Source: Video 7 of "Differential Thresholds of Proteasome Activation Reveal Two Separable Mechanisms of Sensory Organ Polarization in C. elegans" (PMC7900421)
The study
The authors film living C. elegans embryos to ask how the sensory organs of the head take shape, among them the paired amphid (AM) organs, each with a pore and a bundle of sensory neuron dendrites.

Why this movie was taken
A UV laser was aimed at one of the two AM pores, leaving the other side as internal control. Embryos are wild type (label N2), lima bean to 1.5-fold stage. Green: PAR-6, an apical polarity protein marking sensory organ pores and the apical lumen of pharynx and intestine. Magenta: pmir-124 reporter, marking AM neuron cell bodies and dendrites, plus a few other ciliated neurons. Left panel: before ablation, target circled in white, shown only at the start and then black; middle: after ablation; right: unablated wild-type embryo. Yellow arrowhead: ablated side; white arrowheads: untouched AM pores. Maximum projections of about 40-45 planes 1 µm apart, every 2 min; clock 00:00 to 00:38 (h:min). Scale bar probably 5 µm, as in the companion movies.

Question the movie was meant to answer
What happens to the AM pore and dendrites on the ablated side, compared with the untouched side and the unablated embryo?

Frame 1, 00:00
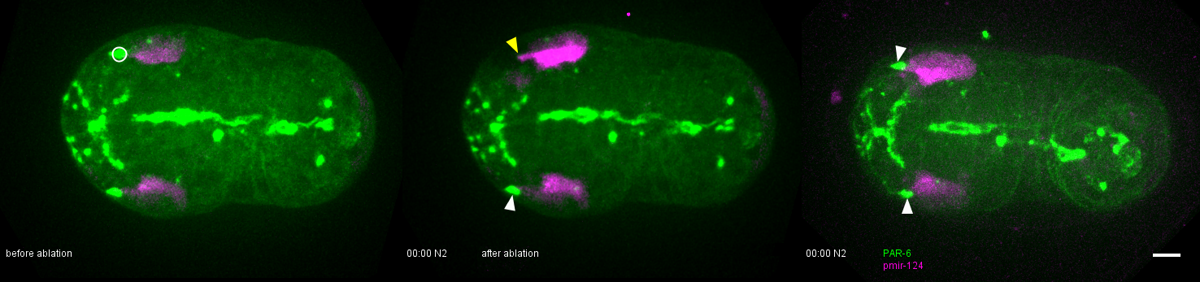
The amphid is a paired sensory organ in which, as known from other work, 12 neurons gather their dendrite tips with sheath and socket glia at a pore that will open to the outside. PAR-6 marks the apical surfaces meeting there, and pmir-124 marks the neurons behind it. Earlier studies indicate that amphid dendrites lengthen largely because their tips are anchored anteriorly and carried toward the nose with the spreading epidermis, while the cell bodies lag behind. Destroying one pore therefore tests whether that attachment is needed to draw the dendrites forward.

Before ablation, the organs are matched: on each side of the head a compact PAR-6 focus caps the anterior end of a neuron cluster, and the dendrites are still short. After ablation, the targeted focus is gone, while its neurons remain and still taper to a short forward process. The damage looks local, since the opposite pore, the other sensory-organ foci near the nose, and the pharyngeal and intestinal lumen all keep PAR-6. Bleaching alone could also erase the focus, so recovery matters. The ablated-side neurons show brighter pmir-124 signal, for reasons this frame cannot settle. The unablated embryo has both pores in place, setting the normal course.

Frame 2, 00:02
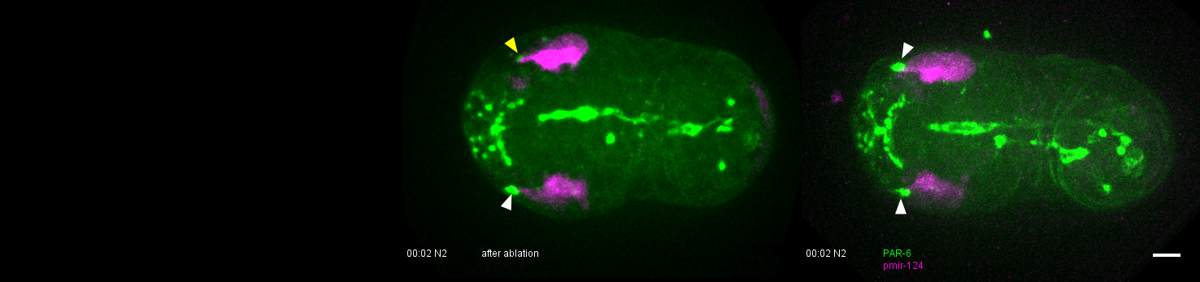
A small PAR-6 speck now stands at the end of the ablated-side dendrites, where none could be made out two minutes earlier. It is clearly above the surrounding signal but much smaller than the opposite pore, so no compact cap has returned. PAR-6 can exchange within seconds to minutes at the cortex of the one-cell embryo, so so quick a reappearance fits partial recovery from bleaching at a surviving scrap of apical membrane, or resealing of damaged tips, better than a pore rebuilt from new. Two minutes do not separate these.

The ablated-side dendrites do not snap back toward their cell bodies: their tip still lies within about half a micrometre of where the pore stood before the laser. Either little tension was pulling on them at this early stage, or some attachment survives; this frame cannot say which. The opposite pore and both pores of the unablated embryo keep bright PAR-6 at the dendrite tips, and none has clearly moved forward, so the sides cannot yet be compared for dendrite extension.

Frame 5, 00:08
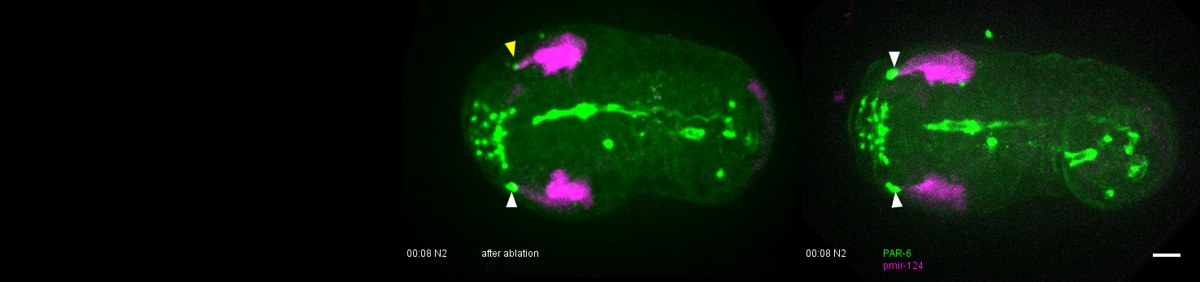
The amphid organs are beginning early dendrite extension. In the unablated embryo both pores advance roughly 1-2 µm toward the nose, leading their neurons, while the other head sensory foci draw together anteriorly. This fits a pore carried forward with its surroundings while the cell bodies lag, although no epidermal marker is present to show the carrier.

On the ablated side, the PAR-6 speck at the dendrite tip brightens a little until 00:04 and then holds steady, far smaller than the opposite pore. The early rise that stops short is what partial bleaching recovery of a small surviving apical remnant would give, though slow rebuilding is not excluded. The tip drifts toward the midline with little forward gain, but the untouched pore in this embryo has also scarcely advanced, so the lesion cannot yet be blamed. The neck behind the ablated tip becomes narrower and more distinct without retracting, so the dendrites remain intact. From the same neurons a faint process, a short stub at 00:04, now runs about 5 µm toward the midline and reaches the pharyngeal lumen in projection. It is probably an early axon.

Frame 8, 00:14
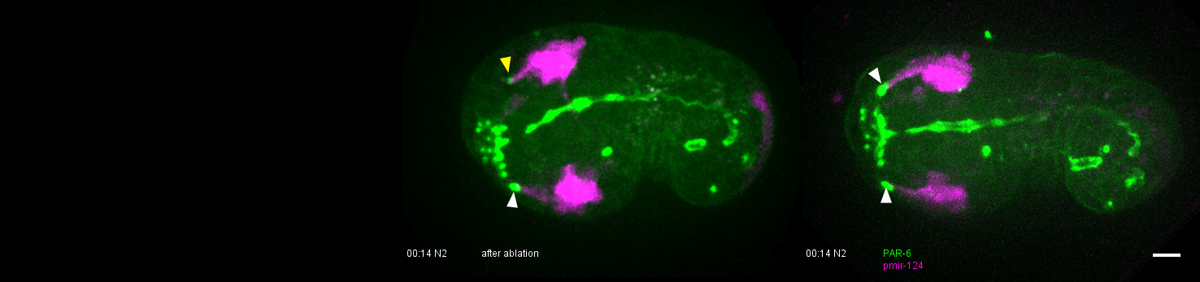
Dendrite extension is now under way in the unablated embryo. Both pores move another 1-2 µm toward the nose, one also swinging inward toward the other sensory foci, and its dendrites stretch into a long curved bundle while the cell bodies stay behind. The pharyngeal lumen also reaches forward to these foci, probably as it links to the mouth.

In the operated embryo, the untouched pore closes on the foci while its cell bodies come to lie almost 2 µm farther back, so its dendrites lengthen despite little forward gain by the pore. The damaged tip advances about 1 µm and its neck lengthens slightly, but it stays 8-9 µm from the nearest focus. Its inward drift is largely shared with the foci and pharynx tip, and the pharynx tilts, so the head is probably rolling; the roll may also supply part of the cell-body shift. A weak coupling may remain.

The PAR-6 speck has not brightened, which makes bleaching alone less likely. The medial process is clearer, and its end has crossed the pharyngeal lumen in projection, moving about 2.5 µm while its cell bodies shift about 1 µm. This favours an axon growing from living neurons.

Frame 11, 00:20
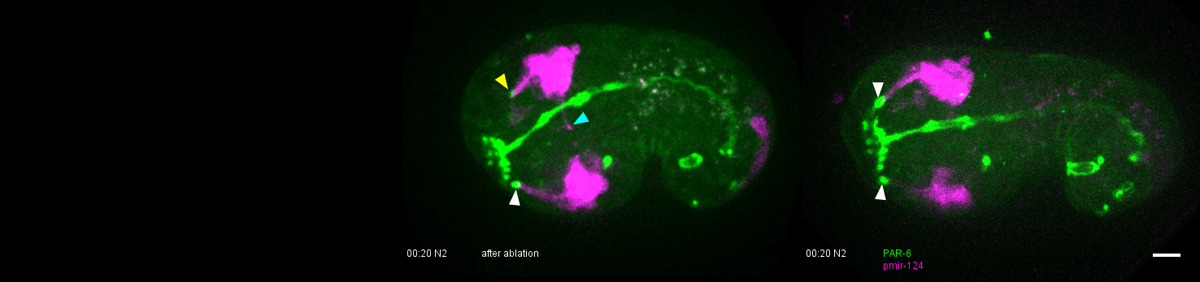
The two amphids of the operated embryo now clearly diverge. On the untouched side, the pore keeps its bright PAR-6 cap and closes on the nearest head foci while the cell bodies shift back about 1.5 µm, stretching the dendrites between them. On the ablated side, the tip, neck and cell bodies shift inward together, with no clear lengthening, and the gap to the foci does not close. The small forward gain seen earlier has not continued, which weakens the case for residual coupling. In the unablated embryo both pores converge on the foci. Twenty minutes on, the PAR-6 speck is still small and dim, making real loss of apical material more likely than bleaching.

The rest of head morphogenesis proceeds: the pharyngeal lumen joins the anterior foci in both embryos, probably through the arcade cells. The medial process, now marked by a new arrowhead, thickens beyond the pharyngeal lumen and its bright end broadens from 00:18, like a growth cone exploring or branching. A fainter point runs ahead of it and moves almost 5 µm toward the opposite neurons in six minutes, about three times the shift of its own cell bodies. It is probably the end of a thinner leading axon, though the link between them is hard to see. Such growth argues against general neuronal death.

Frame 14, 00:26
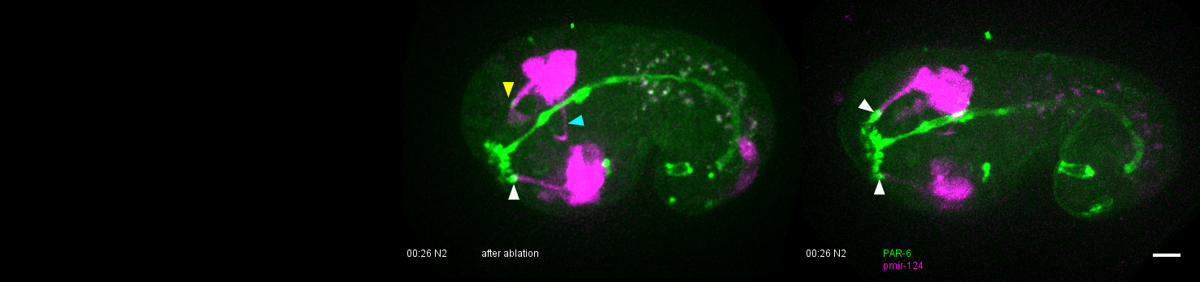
The neurons behind the destroyed pore are alive and wiring up, even though their dendrites still gain no forward ground. The bright part of their medial process moves a further 2 µm past the pharyngeal lumen, beyond the roughly 1 µm shift of the cell bodies, and by 00:24 carries a 2 µm arm hooked toward the nose. This makes an axon much more likely, and its course fits the amphid commissure. Amphid axons are known to turn into the nerve ring, so it is probably responding to guidance cues. In the unablated embryo a fainter process emerges beneath the lumen from 00:22 and by 00:26 also runs toward the nose, so both the growth and the turn are probably part of the normal program. Other work found the same split: when epidermal fate was blocked, amphid dendrites failed to extend but the axon commissure formed normally (PMC6400498).

The ablated tip remains poor in PAR-6 and moves inward by about 2 µm, slightly more than its cell bodies. A dim group of other pmir-124 cells, separate since the start, now overlaps it in projection and should not be read as dendrite growth. Its gap to the foci shrinks a little sideways, perhaps through crowding or weak coupling. By contrast, the untouched pore abuts the foci behind a straighter, clearer dendrite bundle. In the unablated embryo, one pore swings inward about 2.5 µm and slightly forward, lengthening its dendrites. Axon outgrowth and dendrite extension thus appear separable.

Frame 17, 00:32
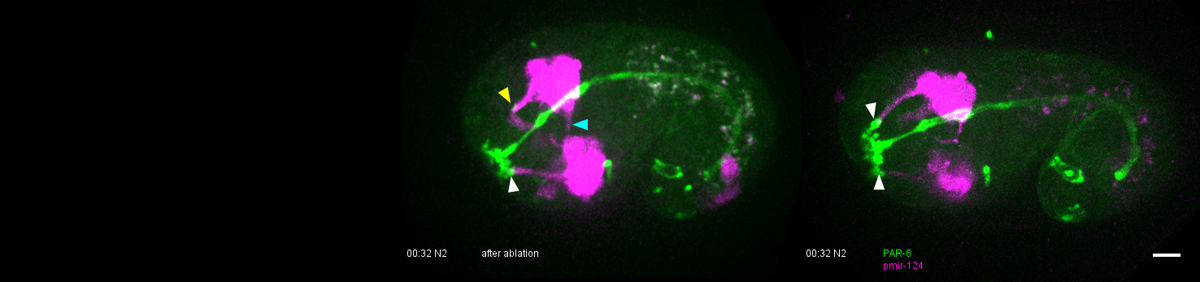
The axons now advance, while the dendrites cut off from their pore remain stalled. On the ablated side the medial process lengthens its forward-turning arm by about 1 µm, mostly in the first two minutes, and keeps that shape as its bend disappears behind the opposite neurons. Overlap in projection cannot show contact. In the unablated embryo, the process beneath the pharyngeal lumen becomes distinct, reaches about 1.5 µm farther inward, and is now a shaft with a forward-pointing arm like the one in the operated embryo. The shared shape strengthens the view that this is normal axon growth rather than a response to injury.

In the operated embryo, both neuron clusters move inward, by roughly 1 µm on the ablated side and 2 µm on the untouched side, while the front of the pharynx stays put and its rear tilts slightly away from the untouched side. Opposite movements of the clusters argue against rolling alone, and probably reflect ganglia closing around the pharynx, although brightening reporter may exaggerate their edges. The ablated tip makes no forward progress and keeps only a trace of PAR-6; its neck thickens or brightens rather than extending. The untouched pore draws about 1 µm closer to the midline, and one pore in the unablated embryo swings inward nearly 2 µm, both still joined to their dendrites.

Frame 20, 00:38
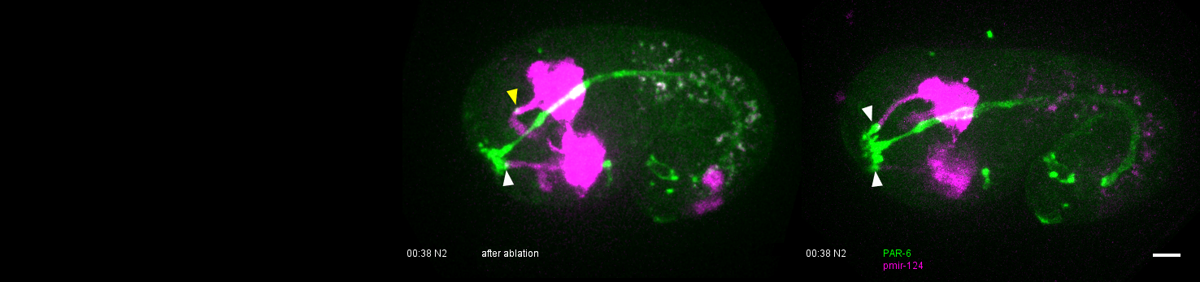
The ablated-side dendrites end the movie still stalled, although the rest of the embryo keeps developing. Their tip holds only a trace of PAR-6 and gains no forward ground, leaving it about 7 µm from the nearest head foci. The untouched pore moves about 1 µm forward and inward with its dendrites attached, and both pores of the unablated embryo hold their places among the foci. The tails of both embryos extend by roughly 3-4 µm, so general arrest does not explain the stall. After 38 minutes, an intact pore appears necessary for normal dendrite extension, probably by coupling the tips to forward-moving tissue.

In the operated embryo, the neuron clusters close in around the pharynx and a thick process now bridges them, probably nerve-ring axons meeting or crossing, though projection cannot show contact. The forward arm lengthens about 1 µm, mostly by 00:36. It can be followed from frame to frame back to the hook on the ablated-side process, so it probably still belongs to those neurons, but its bend now lies over the opposite cluster and a contribution from there cannot be excluded. In the unablated embryo a process likewise reaches the opposite neurons' outline.

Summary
The amphid is a paired sensory organ whose dendrite tips meet at a PAR-6-rich pore. Earlier work shows the tips attached to the spreading head epidermis and carried noseward while the cell bodies stay behind (PMC6400498). At 00:00 the targeted pore had lost its PAR-6 focus, but its neurons and the other lumens remained. In the unablated embryo both pores began advancing by 00:08, then converged on the head foci as their dendrites stretched into long bundles by 00:26.

In the operated embryo, the distance from dendrite tip to cell-body centre grew from about 9 to 14 µm on the untouched side, as its pore closed on the foci. On the ablated side it grew only from about 7 to 9 µm, nearly all by 00:14. The two sides had clearly diverged by 00:20. The ablated tip drifted inward, partly with a rolling head, but stayed short of the foci with a speck of PAR-6. Meanwhile the pharyngeal lumen joined the anterior foci by 00:18, a probable axon grew from 00:04 onward, and both tails extended, so development continued.

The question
After ablation, the pore did not regain a compact PAR-6 cap within 38 minutes. Its dendrites neither snapped back nor extended normally: they stayed short and separated from the head foci. The untouched pore kept its cap and joined the foci with a long bundle, as did both pores in the unablated embryo. Frames 00:20, 00:26 and 00:38 show this best against 00:00.

The movie answers clearly what happened, but only partly why. It supports the pore as the attachment that extends dendrites, but one operated embryo, with no off-target laser hit and no epidermal marker, cannot exclude damage to dendrite tips, glia or neighbouring epidermis. In the companion movie of epidermal ablation, hitting epidermis beside one pore also leaves that pore behind. That fits pore and epidermis acting as one mechanical unit, but it also means collateral epidermal damage here could produce the same stall.

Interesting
First, a probable axon grows while the dendrites stall. It appears at 00:04, crosses the pharyngeal lumen in projection by 00:14, and carries a forward-turning arm by 00:24, which can be followed to 00:38. A process with the same shape appears in the unablated embryo from 00:22. Axon outgrowth and turning may therefore not need the pore, as in embryos lacking epidermal fate, whose amphid commissure forms although dendrites fail (PMC6400498). I am fairly confident of the growth, less of its owner after 00:32, when the clusters overlap. Single-neuron labelling and an axonal marker after ablation would test this.

Second, cell bodies on the untouched side end about 3-4 µm farther back, whereas those on the ablated side do not retreat. It is tempting to credit pull along the dendrites, but the unablated embryo, with both pores intact, shows a smaller version of the same asymmetry, about 2 µm on one side and almost none on the other. The pharynx also tilts by about 30 degrees in the operated embryo, and measured along it the asymmetry does not hold. Rolling of the head is the likelier cause. Tracking nuclei in three dimensions against the pharynx, in several embryos, would settle it.

Third, a PAR-6 speck appears at the ablated tip between 00:00 and 00:02, stops brightening by about 00:04, and never grows into a pore. It may be surviving apical material that recovered from bleaching but cannot rebuild or hold an attachment. I am sure of the speck, unsure of its meaning. Junction and glial markers, longer filming and a low-power bleaching control would help.

